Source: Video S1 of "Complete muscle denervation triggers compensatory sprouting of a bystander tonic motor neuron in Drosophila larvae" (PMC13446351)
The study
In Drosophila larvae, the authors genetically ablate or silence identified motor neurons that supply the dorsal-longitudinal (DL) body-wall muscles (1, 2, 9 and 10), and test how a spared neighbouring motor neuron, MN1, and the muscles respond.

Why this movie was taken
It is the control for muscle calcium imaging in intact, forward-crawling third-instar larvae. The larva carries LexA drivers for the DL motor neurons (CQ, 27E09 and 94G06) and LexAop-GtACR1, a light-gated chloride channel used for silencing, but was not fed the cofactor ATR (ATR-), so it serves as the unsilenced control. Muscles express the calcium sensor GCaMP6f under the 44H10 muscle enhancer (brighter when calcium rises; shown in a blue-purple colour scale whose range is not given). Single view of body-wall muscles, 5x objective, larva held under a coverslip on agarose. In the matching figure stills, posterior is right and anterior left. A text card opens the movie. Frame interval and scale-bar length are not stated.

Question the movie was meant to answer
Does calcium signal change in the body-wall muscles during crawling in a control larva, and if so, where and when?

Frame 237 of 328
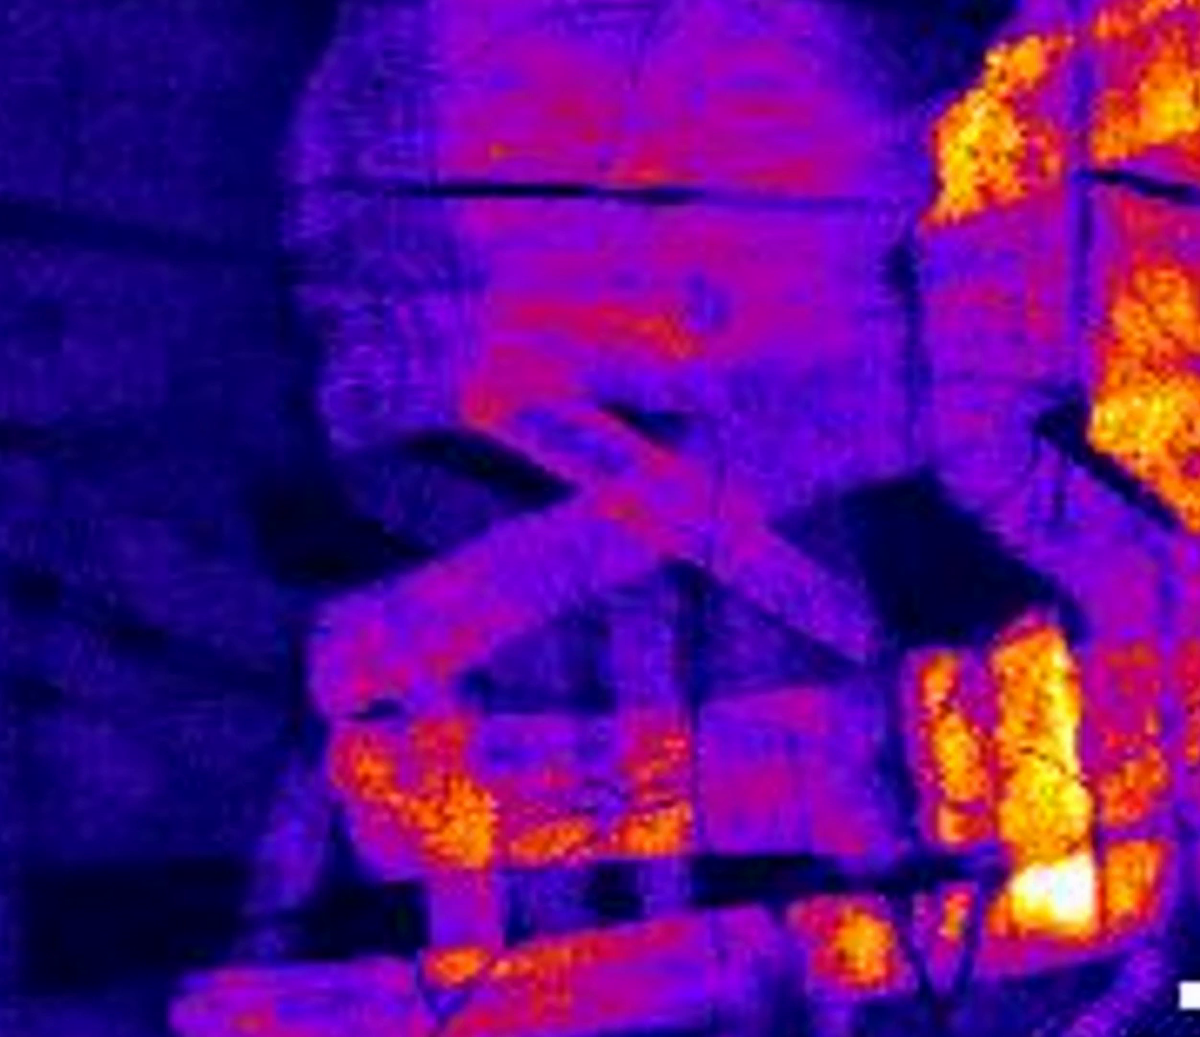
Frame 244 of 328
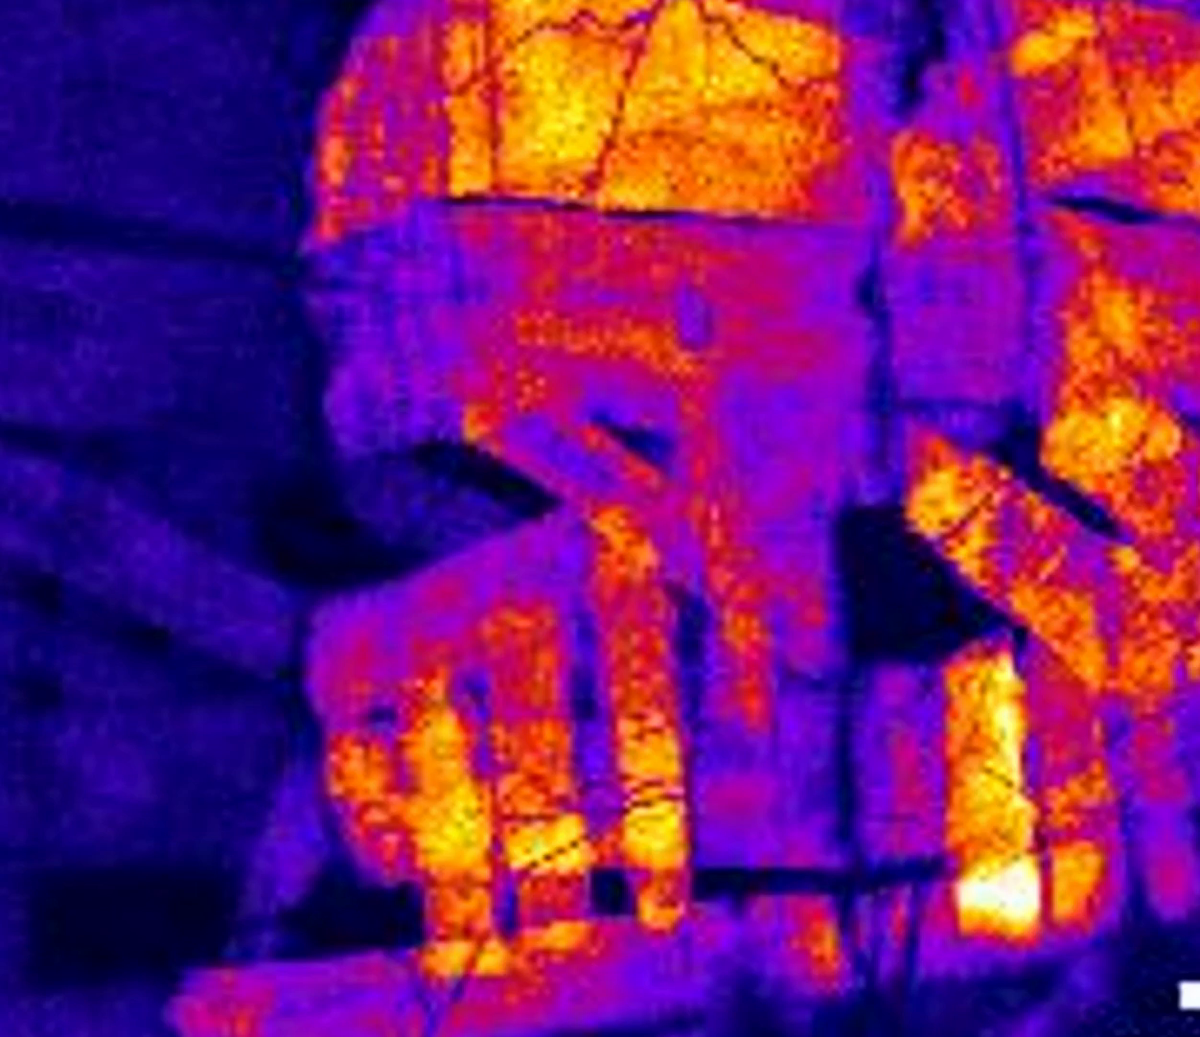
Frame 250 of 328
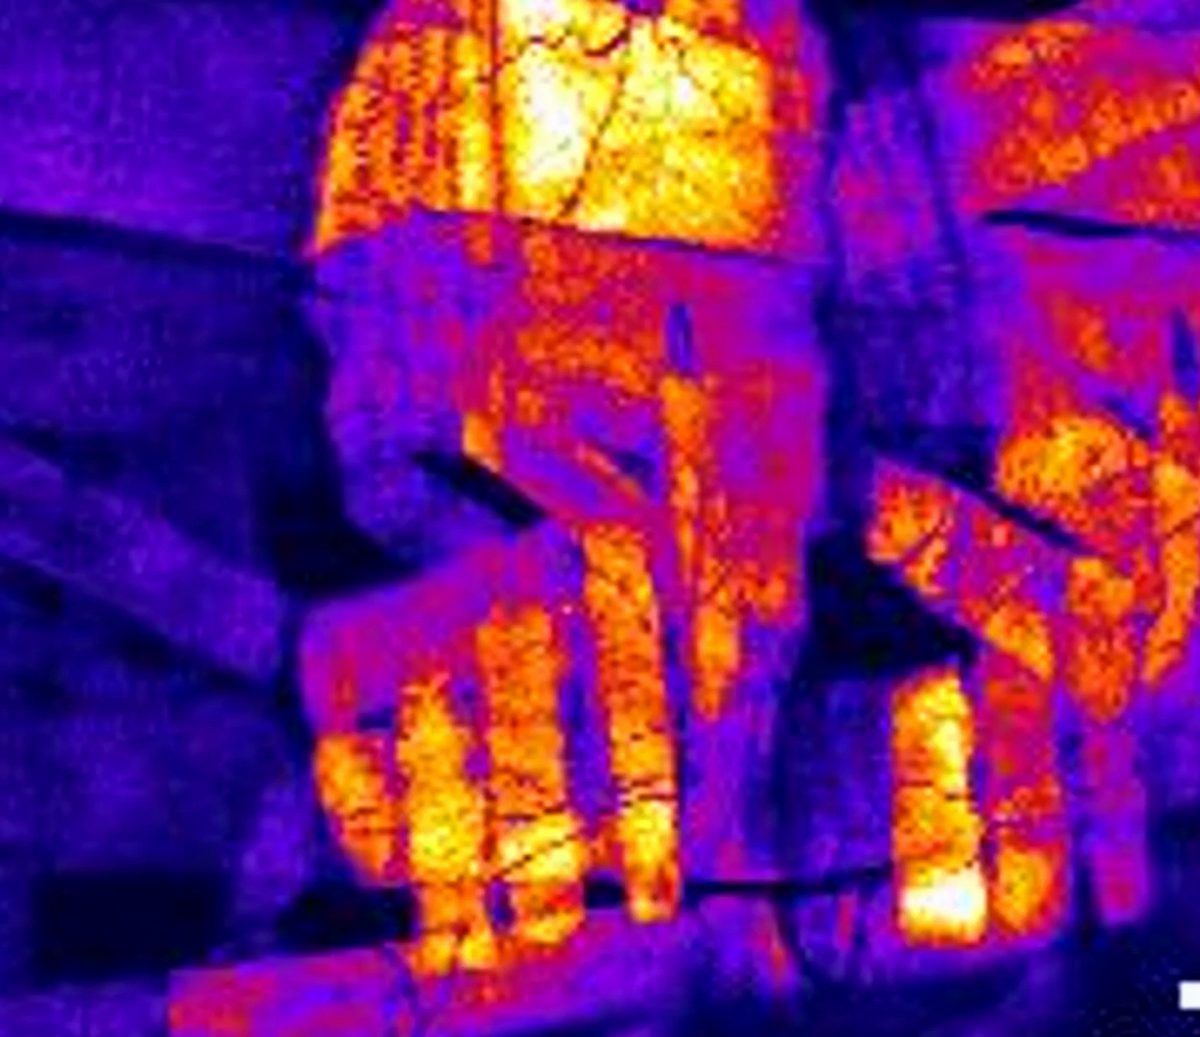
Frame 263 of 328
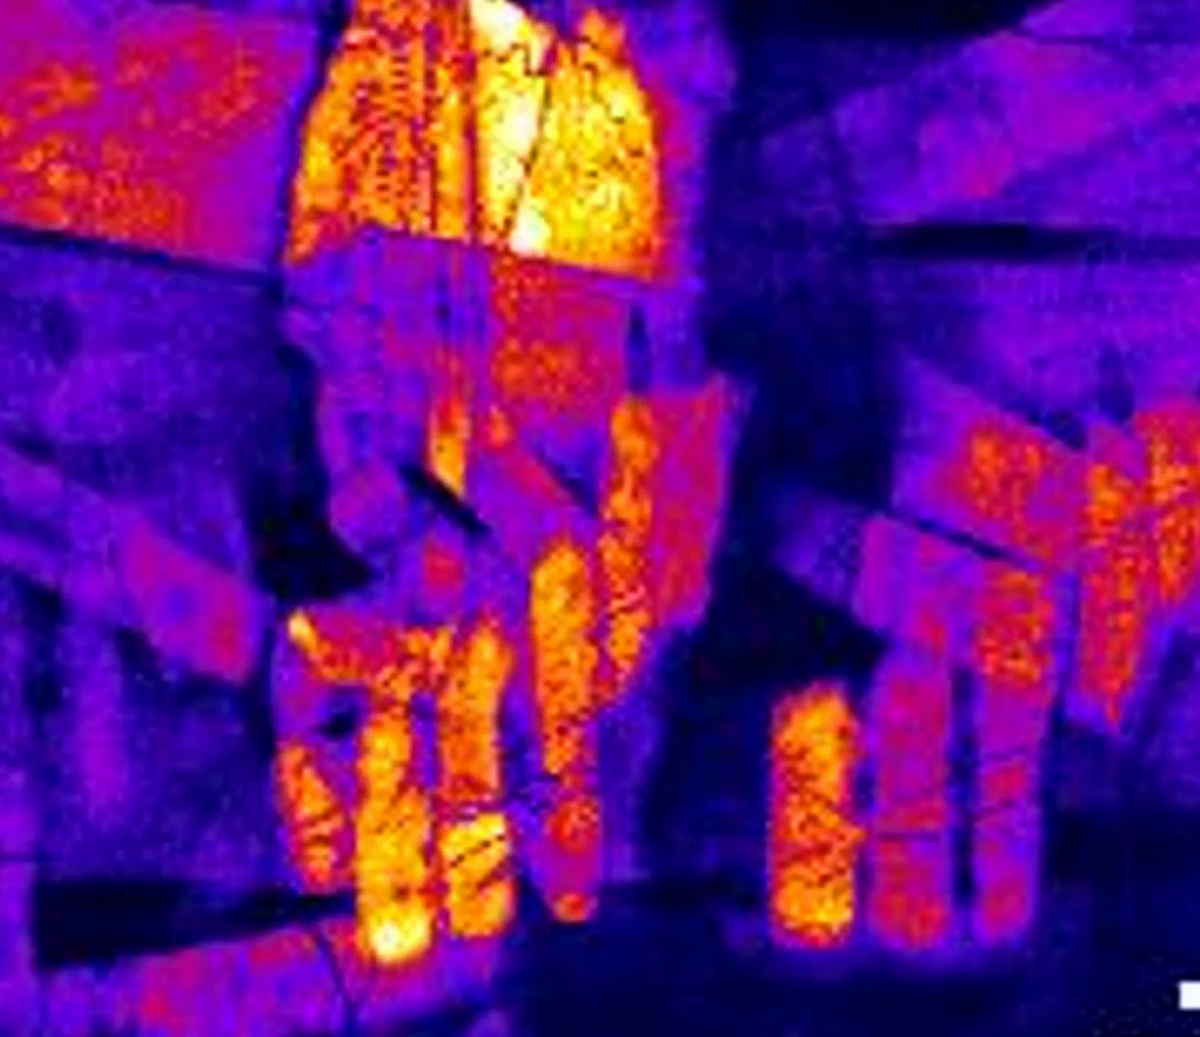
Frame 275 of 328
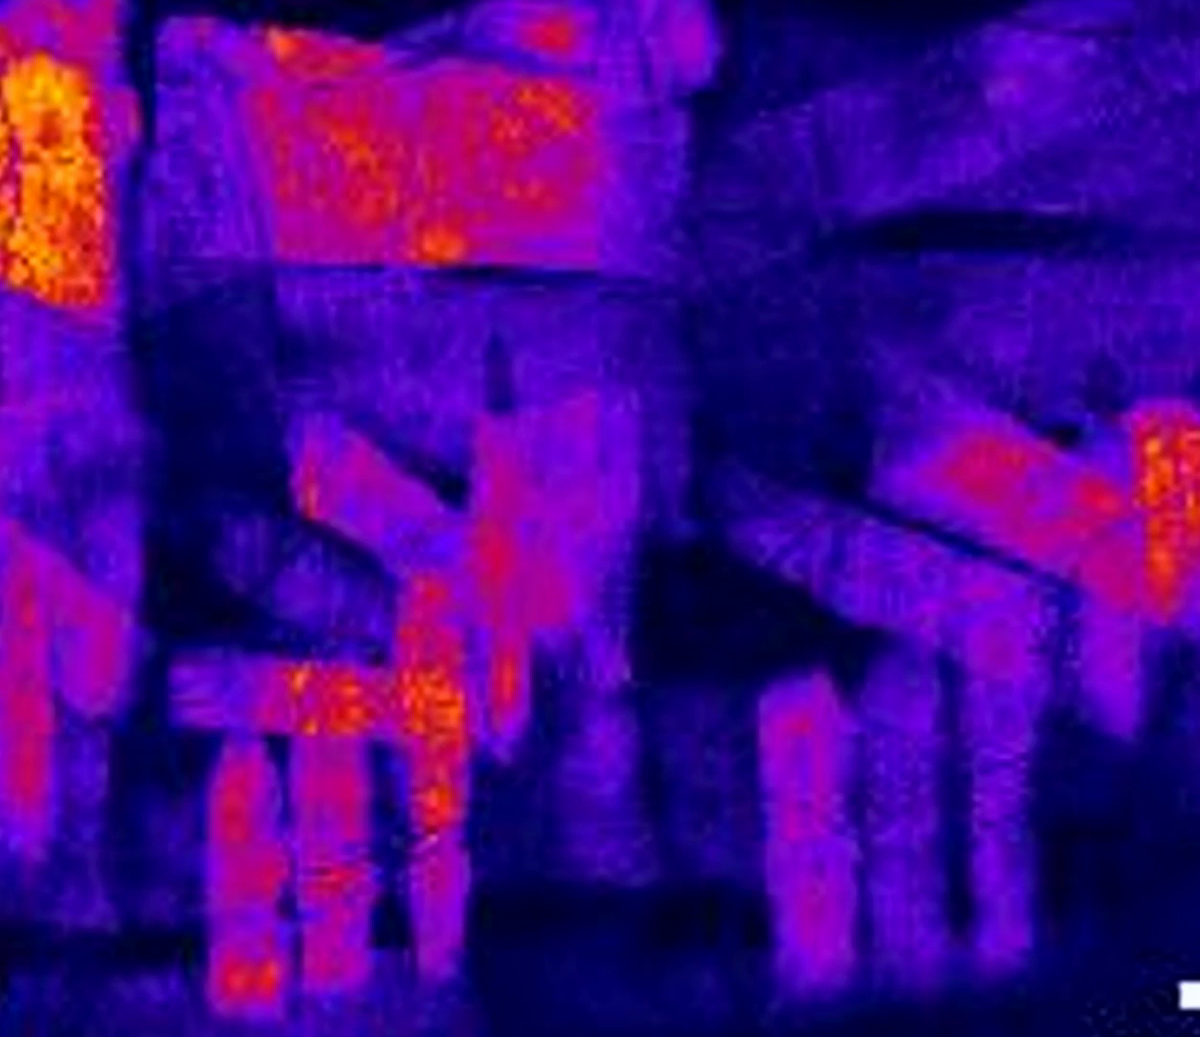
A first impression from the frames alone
Muscle 9 seems to lead muscle 10 in the third segment the wave enters, the reverse of the order in the two segments behind. Seen: in the rear segment the muscle 10 position is clearly raised by 180 and muscle 9 only by about 215-218. In the central segment, 10 is raised from 180 on and 9 jumps at 237. In the segment ahead, the muscle 9 position brightens weakly at 250, more at 261-263 and strongly at 271. The muscle 10 position below the cleft stays much dimmer, and the lateral longitudinal territory shows no comparable early rise. Established from the notes: muscles 2 and 10 are reported as the first group and 9 as the second in younger larvae. Inference: the within-segment order may not be fixed. It could depend on segment identity, wave phase or wave speed, or muscle 10's drive could be weaker ahead. Only the posterior part of this segment is visible and it is leaving view, so an early rise in 10's unseen anterior part cannot be excluded.

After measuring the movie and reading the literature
Muscle order is not reversed ahead
In the one crawling wave filmed, the muscle that seemed to switch on first in the third segment is just the brighter one; its dimmer neighbour began to brighten earlier or at about the same time, so the order is not reversed.

The needed tests that cannot be run come first: this is one wave in one larva, with no raw data, no second intact control among five movies opened, and only the posterior part of the forward segment in view.

A forward crawl is a wave of muscle contraction from tail to head. Within a segment, published work in younger larvae places muscles 2 and 10 in the first group to fire, 9 in the second and 1 in the third, with some variation at high speed. The first reader saw muscle 9 light up while 10 stayed dim in the third segment entered, and asked whether the order had reversed.

The brightness difference is real in that one segment: 9 reaches about 140 units and 10 about 52. The reversal is not supported. The 10 position leaves baseline at 231-237 and has gained 6.5 units by 244, when 9 has gained about 2; 9 jumps at 250. Moving the boxes 300 times within this segment left 10 first in 95-99% of placements at low thresholds, and the detector gave no false onsets on quiet frames. The raw red channel agrees.

Several measurements narrow the claim. At a higher threshold most placements tie and 9 wins 15%. Scaled to each muscle's own peak, 10 leads by about two raw frames at 5-10%, but the two tie from 30% upward. The groove behind 10 brightens as much as 10 does, so movement or scattered light may add to the early rise; against that, the rise does not fall with distance from the bright segment, and the 9 area, beside the brightest muscle, rises three times less. The safe reading is that 10 starts first or the two start together; 9 leading is about 5% likely.

Of the three segments, 10 is clearly first in the central one. In the rear one both boxes cross a low threshold in the same frame, though 10 then leads to half-peak. The illusion in the forward segment follows from muscle 9's larger signal, which the source paper also plots in Figure 4B.

A shorter 10-to-9 interval in the forward than the central segment, and a relatively later lateral fibre, are seen, but the rear interval at 5-10% of peak is equally short. The cause is untested, and muscles 1 and 2 overlap 9 and 10. The paper does not discuss within-segment order in the passages read, its stills are too sparse to decide, and mmc2 holds only reagents.

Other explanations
1. 9 truly leads (about 5%). For: brighter from 250; 9 first in 15% of box pairs at 8 units. Against: 9 is first in under 1% at 2-5 units and has no lead at any fraction of peak.
2. The early 10-position rise is scatter, tissue movement or refocus (about 20%). For: the groove behind 10 rises as much as 10, and the grooves, cleft and 9 area all rise somewhat; the 9 baseline drifted by about -3 earlier. Against: no fall-off with distance, and the 9 area borders the brightest muscle but rises three times less. If true, the order is a tie or unknown, not reversed.
3. The early signal is muscle 2 under 10 (cannot be separated). 2 and 10 are both in the first published group.
4. Wave speed shortened the interval (about 25%, untested: no frame time, one wave).

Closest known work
Nearest: PMC6994239 (Zarin 2019; opened, passages read). Forward groups F1 (2, 6, 10, 11...), F2 (3, 4, 5, 9...), F3 (1, 8...), with some variation, particularly at the fastest velocities. Same: 10 before 9, allowing variation. Differs: first/second instars, averaged crawls; no neighbouring-segment comparison in the passages read. Left as new: only a possible shortening of the 10-to-9 interval in one third-instar wave. PMC13615696 (opened, passages) is rolling, with different muscle order. Others in the searches were not opened.

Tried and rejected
Scatter: distance profile, grooves, cleft and gap argue against it as the main source but do not exclude it, since the groove behind 10 rises equally. LUT dependence: raw RGB gives the same order. Box placement: 300 pairs, same order at 2-5 units, tie at 8. Amplitude-free order: 10 first to 20% of peak, tie above. False onsets: 0 of 300 on quiet frames. The same measurement finds the obvious central 10-before-9 order. Could not be run: more waves, raw file, second control, wider field.

